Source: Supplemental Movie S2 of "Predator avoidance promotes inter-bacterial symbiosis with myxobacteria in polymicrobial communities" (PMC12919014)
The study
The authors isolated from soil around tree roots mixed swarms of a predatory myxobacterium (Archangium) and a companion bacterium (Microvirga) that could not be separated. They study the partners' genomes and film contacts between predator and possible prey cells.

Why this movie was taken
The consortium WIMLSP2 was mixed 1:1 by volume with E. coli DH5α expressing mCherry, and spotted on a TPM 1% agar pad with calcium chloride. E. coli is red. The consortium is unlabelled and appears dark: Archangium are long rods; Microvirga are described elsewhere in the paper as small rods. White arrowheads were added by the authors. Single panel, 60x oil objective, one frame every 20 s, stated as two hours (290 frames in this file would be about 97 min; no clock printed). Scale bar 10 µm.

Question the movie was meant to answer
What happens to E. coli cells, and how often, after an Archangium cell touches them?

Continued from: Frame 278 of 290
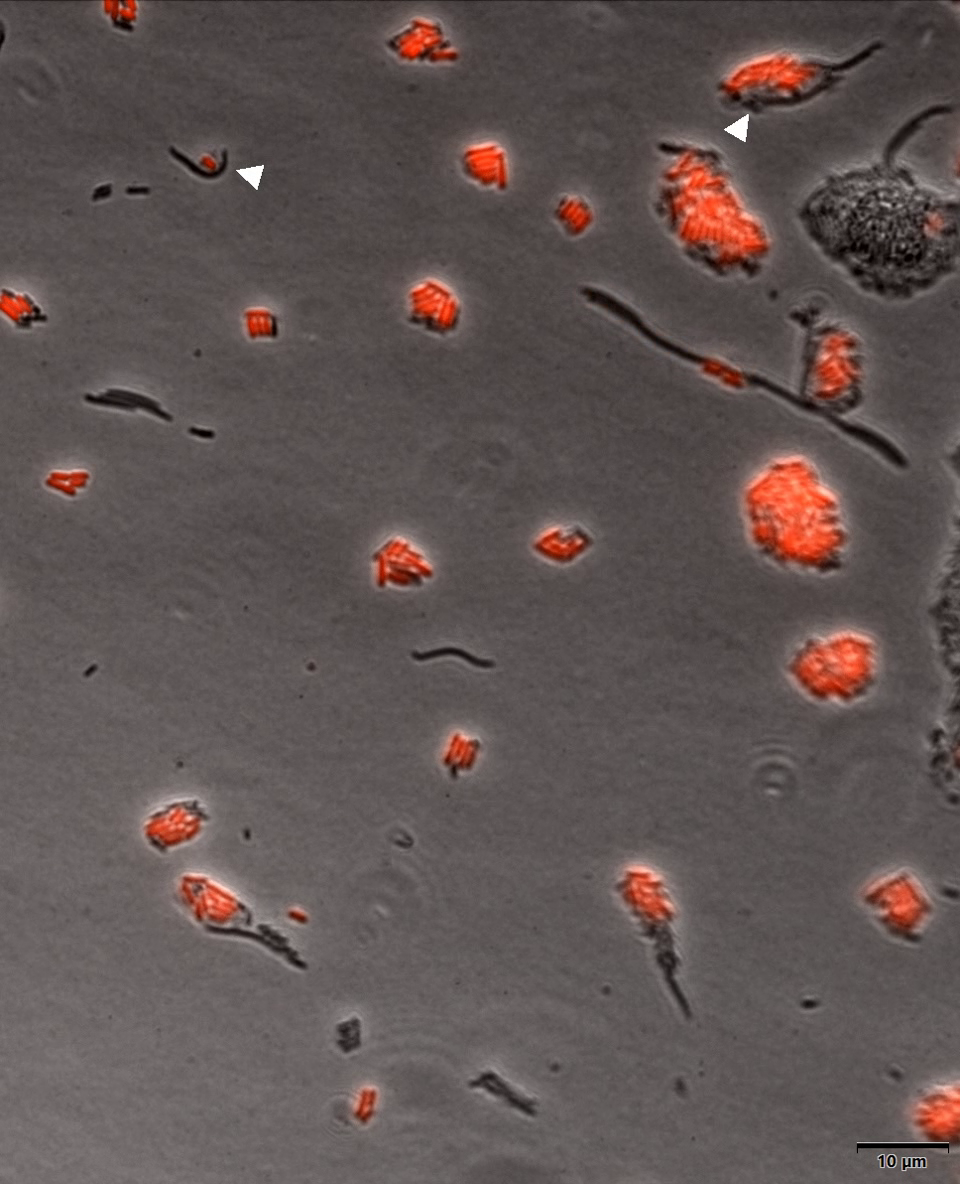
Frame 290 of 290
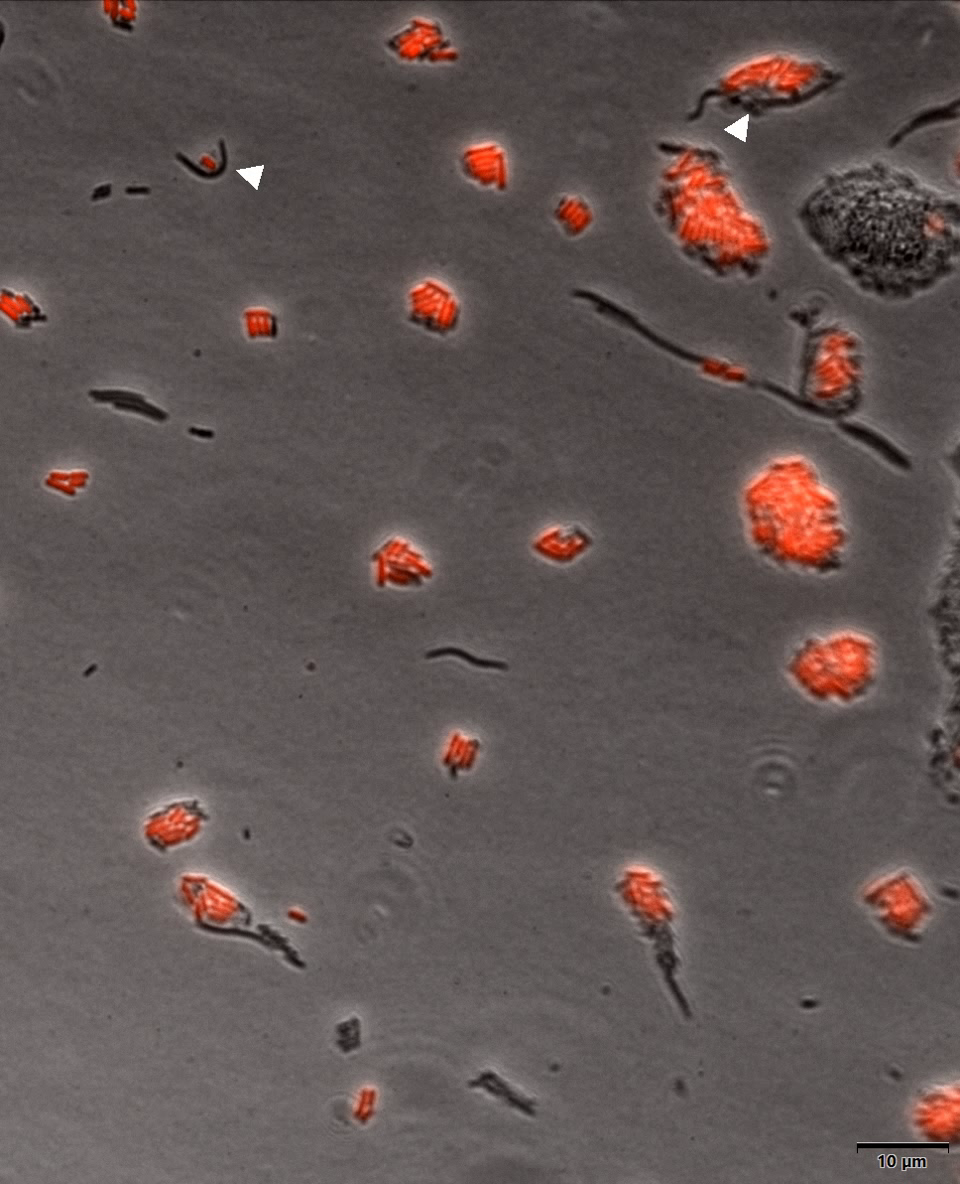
The filament stays lysed: it keeps a rod-like outline without regaining mCherry, so its wall still holds shape after the contents leaked. The predator that slid along it now rests beside the ghost's far third and barely moves for the whole 240 s, perhaps feeding or simply paused. Beside the adjacent microcolony, two rods lying end to end part within 40 s; later the one at the junction draws back, leaving a faint ghost where the terminal short cell had been. The two short *E. coli* between these bodies stay bright, so lysis did not spread to them.

*Archangium* keeps searching. At the upper arrowed microcolony, rods withdraw from one end and a rod emerges from the other within about 160 s. The large aggregate's rod detaches toward the field edge. The solitary rod glides 4–5 µm, pauses, then reverses.

The last arrowed *E. coli* survives about 5,680 s of contact. Over the movie, prey next to patrolling rods have died in repeated steps, one or a few cells at a time, in the upper arrowed, large, filament-side and lower left microcolonies and in smaller groups. Groups without rod traffic kept 94–110% of their mCherry area, so contact seems necessary but not sufficient.

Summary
*Archangium* glides over the starvation agar with frequent reversals, shuttling along prey clusters or back and forth in the open. It meets *E. coli* by direct contact, and cytoplasmic mCherry reports whether the prey's envelope holds. Prey die in small, abrupt steps, usually within 20–60 s, and leave dark bodies. A small group emptied at 400–440 s. A rod reached the arrowed group of about three cells at 100 s; one cell lysed at 480–500 s, a second at 700–720 s, and the third stayed bright to 5,780 s. The upper arrowed microcolony lost its lower edge at 1,120–1,240 s and 1,940–2,040 s. The large, filament-side and lower left microcolonies also lost cells one or a few at a time up to about 4,860 s, with lulls of up to about 14 min. Near 5,340 s a short cell at the filament's end went dark; a rod then slid the filament's length, which emptied within 60 s of 5,480 s. The four patrolled microcolonies ended with 51–85% of their mCherry area, against 94–110% in fourteen groups without rod traffic, so bleaching or general starvation death does not explain the losses.

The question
Touched *E. coli* can lyse abruptly, and this happens repeatedly: at least twenty local stepwise losses, all in groups with dark cells or rods against them. Frames 6–37 show the only encounter timed from first contact, with delays of 380–400 s and 600–620 s and one prey spared. Frames 264–278 show a probable kill 60–100 s into the latest contact, then lysis of the filament about 100 s after the rod began sliding along it; earlier touches may have contributed. Frames 57–63 and 98–103 show the largest rim losses. A true frequency per contact cannot be given: many contacts predate filming, rods hide prey, and ghosts resemble *Microvirga*. Many touched prey survive; in *M. xanthus* about 26% of contacts lysed *E. coli* (PMC8460266). Contact appears necessary but not sufficient; *Microvirga*'s contribution is unresolved.

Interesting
1. Under one predator, touching prey die about 220 s apart and the third survives about 5,680 s of contact. Killing may depend on contact site, predator state or prey physiology; quiescent prey might resist. The difference is clear, its cause a guess. Compare growing and starved prey, and image tagged secretion machinery once identified.

2. The filament died while a rod glided along it at about 9 µm/min: its tip drew back before the rod arrived, and mCherry faded along the whole length together. A local breach probably released turgor and drained one shared cytoplasm before wall digestion; I am fairly confident. So killing may not need a stopped predator. Test with faster imaging, a membrane-potential dye and a wall label.

3. Prey die mostly at cluster rims where rods shuttle, so reversals that look like failed searching may keep predators on prey. Test by comparing kills per minute of rim contact in reversing and non-reversing predators. Short dark cells stay put as rods slide past; species-specific FISH after filming would show whether they are *Microvirga* or ghosts.

